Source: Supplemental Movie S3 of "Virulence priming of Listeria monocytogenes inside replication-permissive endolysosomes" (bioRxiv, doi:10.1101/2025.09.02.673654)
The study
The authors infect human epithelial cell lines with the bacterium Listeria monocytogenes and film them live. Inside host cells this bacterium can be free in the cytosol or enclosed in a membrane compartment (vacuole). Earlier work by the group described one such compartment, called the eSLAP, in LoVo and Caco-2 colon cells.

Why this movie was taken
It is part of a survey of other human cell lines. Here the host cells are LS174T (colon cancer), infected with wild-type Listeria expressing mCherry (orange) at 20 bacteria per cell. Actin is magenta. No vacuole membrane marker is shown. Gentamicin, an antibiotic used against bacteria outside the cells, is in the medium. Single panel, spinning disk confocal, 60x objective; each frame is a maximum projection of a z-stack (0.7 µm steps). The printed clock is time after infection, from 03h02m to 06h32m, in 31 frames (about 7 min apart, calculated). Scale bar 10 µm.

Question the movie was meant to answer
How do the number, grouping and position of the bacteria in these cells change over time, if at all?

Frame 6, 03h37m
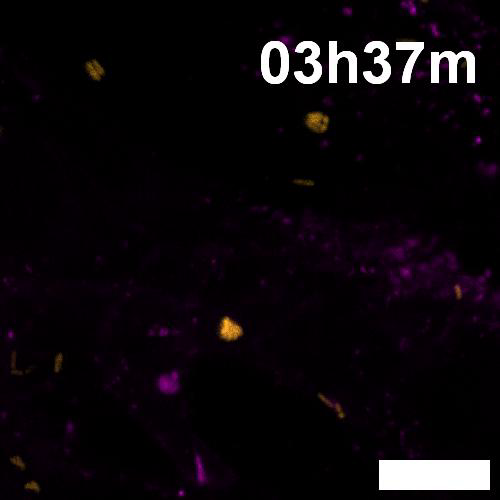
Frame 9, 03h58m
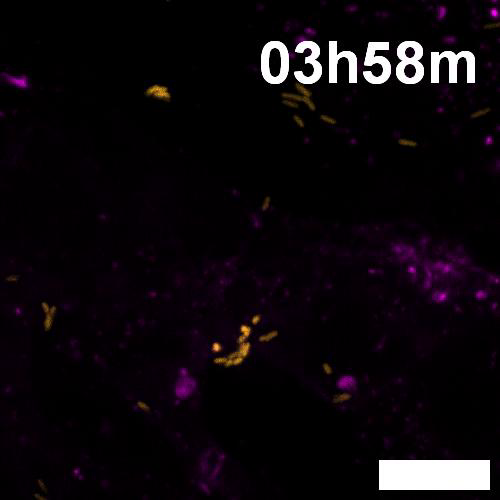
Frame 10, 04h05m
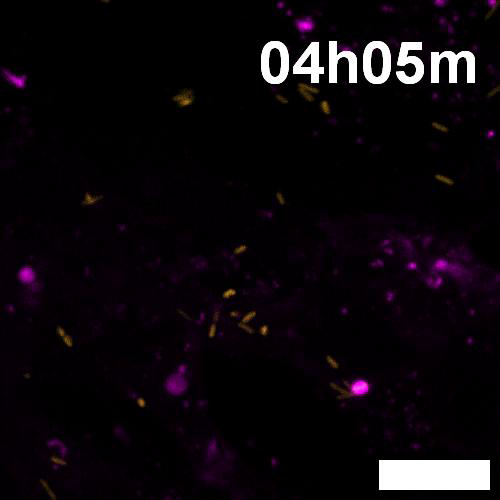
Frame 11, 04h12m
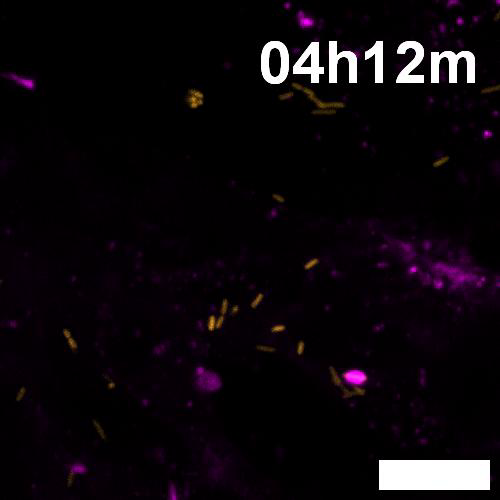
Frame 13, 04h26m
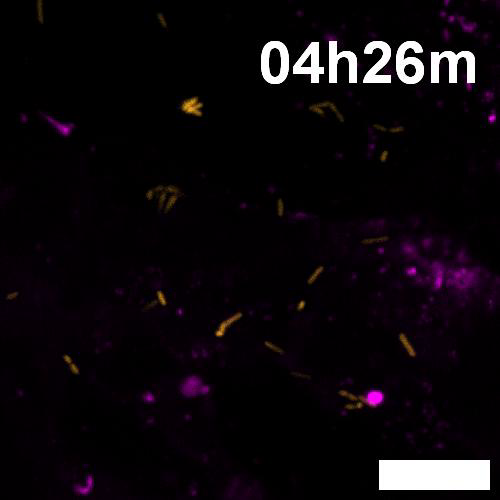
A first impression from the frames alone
Two separate bacterial clusters come apart within about one frame interval of each other. Seen: both clusters stay compact for about 50 min while their mCherry signal rises. The central one sheds rods from its lower edge at 03h51, and both are dispersed by 03h58. The rods do not regroup. Too many rods appear in 7 min to come from division. Inference: two vacuoles probably ruptured. Near-synchrony could reflect a shared age or size since uptake, a host-wide trigger such as calcium or membrane stress, or chance. The two clusters differed in growth (about 1.8-fold and 1.4-fold), which argues weakly against a simple load threshold and for a clock or common trigger. Two events cannot exclude coincidence.

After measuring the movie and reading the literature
Two Listeria clusters burst minutes apart
Two of three compact groups of Listeria in one field break up between 03h44 and 03h58 while the third stays together, and in other movies pairs burst either together or up to nearly four hours apart, so the shared timing may be chance or shared age.

What this movie cannot test comes first: it has no membrane marker, there is no second LS174T field, and one pair cannot separate a shared trigger from shared age or chance.

The event is real. Two of the three compact groups of Listeria in the field, about 21 µm apart, brighten for about 50 min and then break into rods. The central group is intact at 03h44, has rods projecting at 03h51 and is open at 03h58. The upper group is still round at 03h51 and is about six rods at 03h58. The offset is more than zero and at most 14 min. The stated growth, 1.8-fold and 1.4-fold, is reproduced and clipping is small. Repeated frames and focus loss do not explain the break-up, although total signal drops 27% one frame later. The upper rods do not scatter far at first, and the clock may hide some.

The first reader missed the best internal comparison. The third group, at upper left, stays compact until at least 05h43, more than 100 min later. The authors do not arrow it, so its identity is unknown. It was also the dimmest of the three, so a load threshold is not excluded. An actin edge between the two bursting groups suggests different host cells (inference).

Rupture is the likely cause but is inferred. The authors arrow both groups as eSLAPs in Fig S1B, and in the LoVo galectin-3 movie the same change comes with a galectin burst.

Shared timing appears in 2 of 5 other movies. In HCT 116 two groups disperse in the same interval; in the galectin-3 movie two vacuoles are breached in the same interval, one a step ahead. It fails in 3 of 5: MCF-7, 28-42 min apart in one outlined cell; T84, about 14-28 min in a moving field; galectin-8, nearly 4 h though side by side. The group's 2020 paper has a pair rupturing at 4 h 25 min and 7 h, and an intact vacuole in a cell where another had ruptured. A shuffle gives 3 of 6 close pairs against 0.36 expected, but it is post hoc, on selected movies, and confounded by differences between movies; with the third group counted it is 3 of 8.

I favour independent ruptures of vacuoles of similar age, or chance. A local trigger in some cells remains possible, at about 15%.

The paper already shows this pair dispersing in Fig S1B and does not comment on shared timing in the text searched. Its galectin plots align each vacuole to its own rupture, so they cannot reveal it. The deciding test is rupture intervals of all same-cell pairs against different-cell pairs in the same field, with faster imaging and a galectin marker.

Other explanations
1. Within-cell or local trigger (calcium, membrane stress, or the first burst damaging its neighbour), about 15%. For: both S1 clusters disperse at 05h29-05h36; in S7 at 06h11 one has burst while the other, still round, is flooded with galectin-3, and it is dispersed by 06h18. Against: in S8 the adjacent vacuole survives nearly 4 h; the MCF-7 pair in one outlined cell is 28-42 min apart; the present pair probably spans two cells. No test of mechanism is possible.
2. Light or imaging stress, about 3%. Against: the third cluster survives the same exposure, and ruptures in other movies range from about 3 h to nearly 7 h. No unilluminated control exists.
3. Load threshold: disfavoured, not excluded. The two differ 1.7-fold in signal at 03h51, but the projection signal is only a proxy for number. The third, non-bursting cluster was smaller than both at 03h51 (18,866), which fits a threshold weakly.
4. Focus, drift or splice artefact, about 2%. Against: resolved rods afterwards, no repeated frame, no focus loss at frame 9. For: the signal drop in frame 10.
5. Clusters not in a vacuole, merely packed bacteria, about 6%. Not excluded without a marker.

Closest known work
Nearest: PMC7580998 (opened, passages): same group, LoVo eSLAPs. Same: long-lived growing vacuoles that rupture and release bacteria. Different: its Fig 4A pair ruptured at 4 h 25 min and 7 h, and S11 Fig follows a vacuole that ruptured while a control vacuole in the same cell did not. These speak against coupling. Left as new: only that some pairs (here 1, plus 2 in other movies) break up within 14 min of each other, which I found no text describing.
PMC7416114 (opened, passages): sphingomyelin exposure before catastrophic breakage of bacterial vacuoles; a per-vacuole sequence, with no coordination between vacuoles in the passages returned.
PMC4868309 and PMC7485983 (abstract only): Shigella escape and contact with nearby macropinosomes; not paired rupture.
PMC8746789 (abstract only): PrfA inhibition and spacious vacuoles in macrophages.

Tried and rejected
Splice or focus artefact (no duplicate frame; no focus loss at frame 9). Saturation as the source of the growth difference (at most 4% clipped). Phase-correlation drift registration was unreliable (early shifts up to about 14 px), so positions are not drift-corrected. Automated rod counts merge touching rods and miss those under the clock, so they are not used. The radius-of-gyration measure was rejected for dating the upper event (contaminated by nearby rods in frame 8). The shuffle p values were rejected as evidence of coupling (confounded). S1 and S7 look like support for synchrony, but S4, S6 and S8 do not fit. Folders other9 and other14 could not be viewed and were not used; S2, S5 and S9-S14 were not opened (limit of five movies).

